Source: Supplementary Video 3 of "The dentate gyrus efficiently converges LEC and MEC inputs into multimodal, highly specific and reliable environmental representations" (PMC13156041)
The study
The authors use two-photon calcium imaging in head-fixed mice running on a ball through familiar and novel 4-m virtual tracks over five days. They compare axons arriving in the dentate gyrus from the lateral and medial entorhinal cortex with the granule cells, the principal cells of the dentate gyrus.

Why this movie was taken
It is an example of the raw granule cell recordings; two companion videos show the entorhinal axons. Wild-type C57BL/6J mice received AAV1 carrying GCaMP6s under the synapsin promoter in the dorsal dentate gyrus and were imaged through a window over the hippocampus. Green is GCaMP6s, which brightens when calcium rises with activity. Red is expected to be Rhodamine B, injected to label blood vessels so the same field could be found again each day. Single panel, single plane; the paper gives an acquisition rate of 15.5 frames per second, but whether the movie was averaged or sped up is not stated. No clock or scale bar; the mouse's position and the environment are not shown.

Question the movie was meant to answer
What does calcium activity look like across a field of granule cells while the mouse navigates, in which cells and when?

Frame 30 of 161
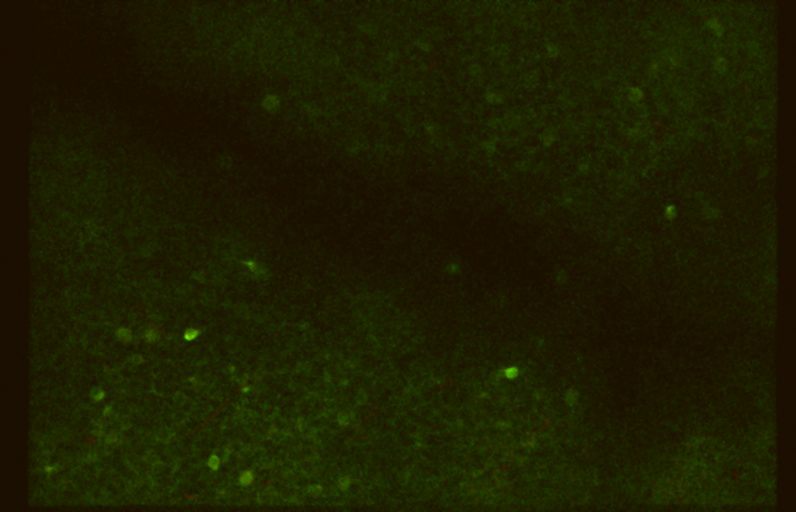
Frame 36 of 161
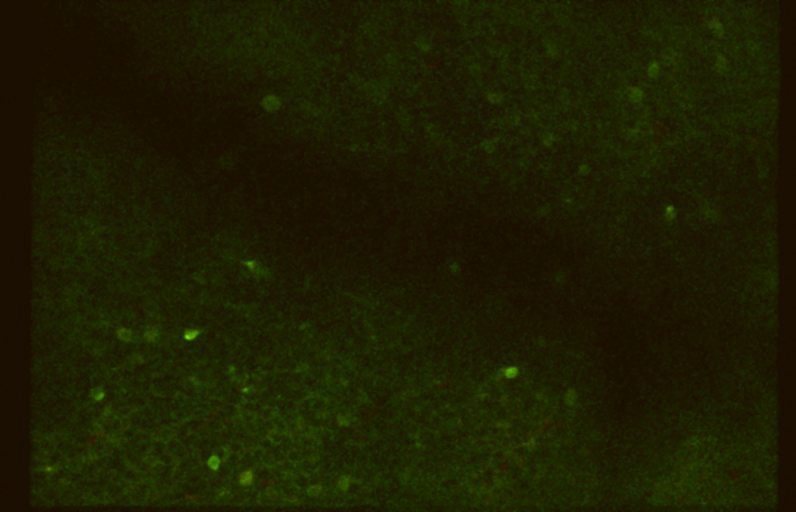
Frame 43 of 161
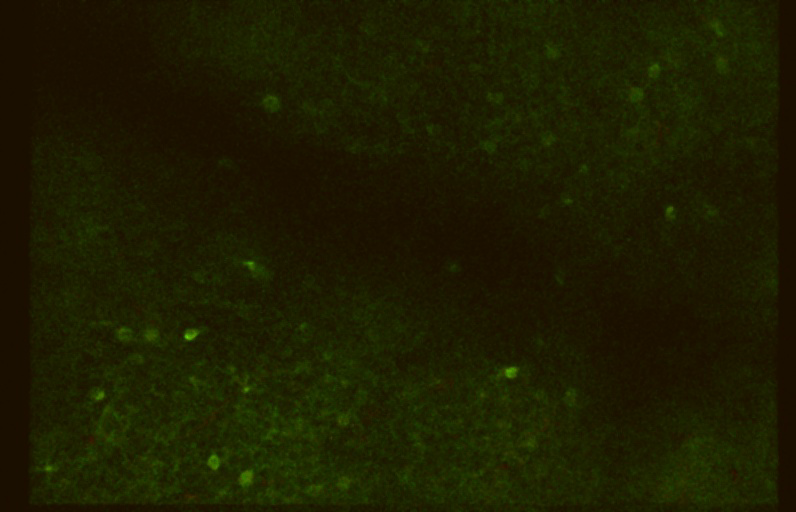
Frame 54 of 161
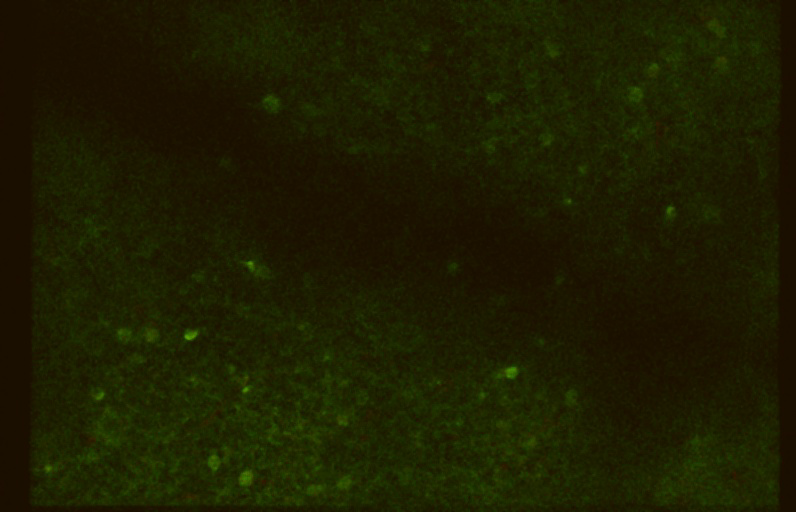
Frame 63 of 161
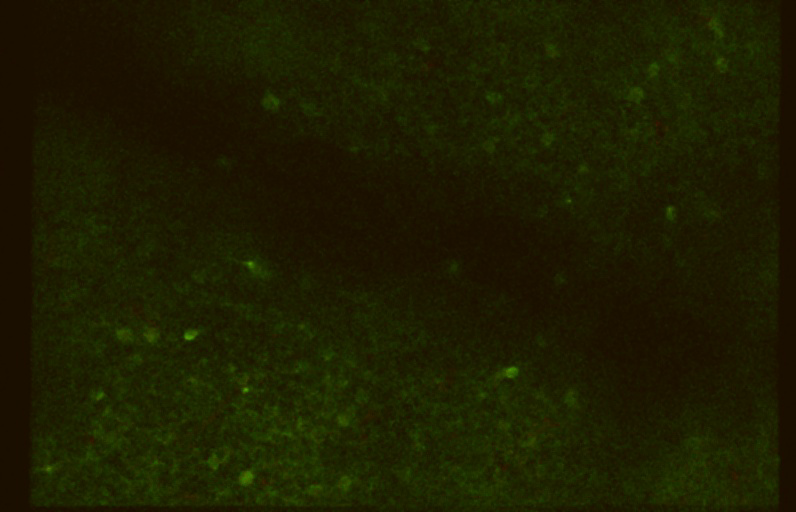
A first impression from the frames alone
Two distant cells rise together three times. Seen: both cells brighten from about frames 27-30, again at about 103-104 and again at about 128-129, each time within a few frames, while the larger, steadily bright cell beside each does not follow. The last two onsets are closest. Inference: shared entorhinal input, common release from inhibition, or membership of one ensemble would explain synchrony across the field better than local movement. They are not copies of each other: after the third rise the lower-edge cell falls by about a fifth while the far soma holds. That suggests shared triggering with different spiking or clearance afterwards. Displayed frames appear to blend about half a second, so the true lag is unknown.

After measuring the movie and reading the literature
Two distant memory-circuit neurons brighten together three times
In one short clip, two nerve cells on opposite sides of the imaged field brightened at about the same times on three occasions, roughly together at the second and third, but because the mouse's position and speed are unknown and other cell pairs also moved together, shared response to the same place or moment is the likeliest and untested cause.

What could not be tested comes first. The file holds no position, speed or second granule-cell recording, so the cause of any synchrony, and whether it survives removal of shared tuning, is untested. A strict chance test run for this revision was weak: moving cells in time by up to 8, 15 or 25 frames, which preserves slow shared epochs, gave p = 0.125, 0.059 and 0.039.

What is seen is real. In one movie, one pair of granule cells about 590 pixels apart rises in 3 of 3 events; 2 of 3 are simultaneous within about one frame, while at the first the upper cell trails by about four. Background is flat and motion at most a tenth of a pixel. Neither cell saturates, and the field's strongest followers of the lower cell lie on these two cells. The upper steady neighbour does not follow; the lower one rises slightly near frames 105-120.

The pair has the highest correlation of 28 (0.86). Full circular shifts give p about 0.01 after allowing for choice of the best pair, and the other six active cells do not explain it (partial 0.88). Against precise synchrony, a one-frame shift fits equally well (0.87), and dropping the third rise lowers the value to 0.65. Two other pairs are correlated (0.83, 0.78), but less securely: one falls to 0.65 without the first 15 frames, the other is matched at 4 of 40 shifts.

After the third rise the lower cell loses 29% of its background-subtracted signal and the upper 12%. Deconvolution places further influx in the upper cell, so continued firing is enough.

The likeliest cause is shared tuning to place, cue or running epoch. The paper's rasters appear to show granule cells active together at the same part of a lap (Fig. 3a; ED Fig. 8a), and fields 50-60 cm wide last seconds. Against this, the first two rises are about 77 frames apart, awkward for cells averaging little more than one field. Recurring sparse synchronous groups are already published, mainly at immobility and within 200 ms (PMC7987346); chance also remains possible. The companion movies show axons and cannot decide.

The source paper plots the general phenomenon but, in the passages and figures opened, does not measure pair synchrony. What is left as new is one example pair. I score it low; whole-session data with position and speed would settle it.

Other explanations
1) Recurrent synchronous sub-ensemble (network events of PMC7987346), about 17%. For: sparse recurring granule-cell groups are published; partial correlation 0.88. Against: those events are within 200 ms and mainly at complete immobility; rise 1 has a lag of about 270 ms if real time, and the caption says the mouse is navigating. Pauses cannot be excluded.
2) Chance in a short clip, about 15%. For: three events, one clip, best of 28-66 pairs; local jitter p 0.125, 0.059, 0.039. Against: full circular-shift p 0.006-0.013 for the best pair.
3) Imaging artefact, below 3%. Against: shifts at most 0.1 px, flat neuropil, no saturation, and the 14 grid points most correlated with A's changes all on A or B.
4) Direct coupling: no evidence; granule cells lack recurrent synapses (source text).
Divergence after rise 3: further influx in B at about frames 146-156 (model-based) is enough; different clearance is not needed, not excluded.

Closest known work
PMC7987346 (opened in part) is nearest: sparse synchronous granule-cell events above shuffle (5.7% of active cells), with recurring correlated clusters (mean 6.7 cells). Same: distributed granule cells repeatedly coactive under two-photon GCaMP6s. Different: events mainly at immobility, within 200 ms; behaviour unknown here. Left as new: only one example pair in a clip described as navigation.
PMC7616703 (opened in part): theta-cycle coactivity of dentate and CA principal cells in exploration, reactivated in dentate spikes; different method and timescale.
PMC9585038 (opened in part): same recording type, granule-cell place maps; no pair synchrony with the terms searched.
PMC5077296 (title and abstract only): sparse spatial granule-cell activity.

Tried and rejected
Registration, saturation, neuropil flicker and neighbour bleed-through: rejected. First deconvolution assumed an 8- or 9-frame window; the lag-7 dip showed about 7, so pair tests were repeated. Distance dependence: none. Local-jitter null, run for this revision: p 0.125, 0.059, 0.039, so sub-second precision is not claimed. Lag convergence as an effect: three events only, not claimed. Axon movies as a control: ambiguous. Earlier wording that two other pairs 'did likewise' is withdrawn: they are correlated, but not shown to have three matched rises.

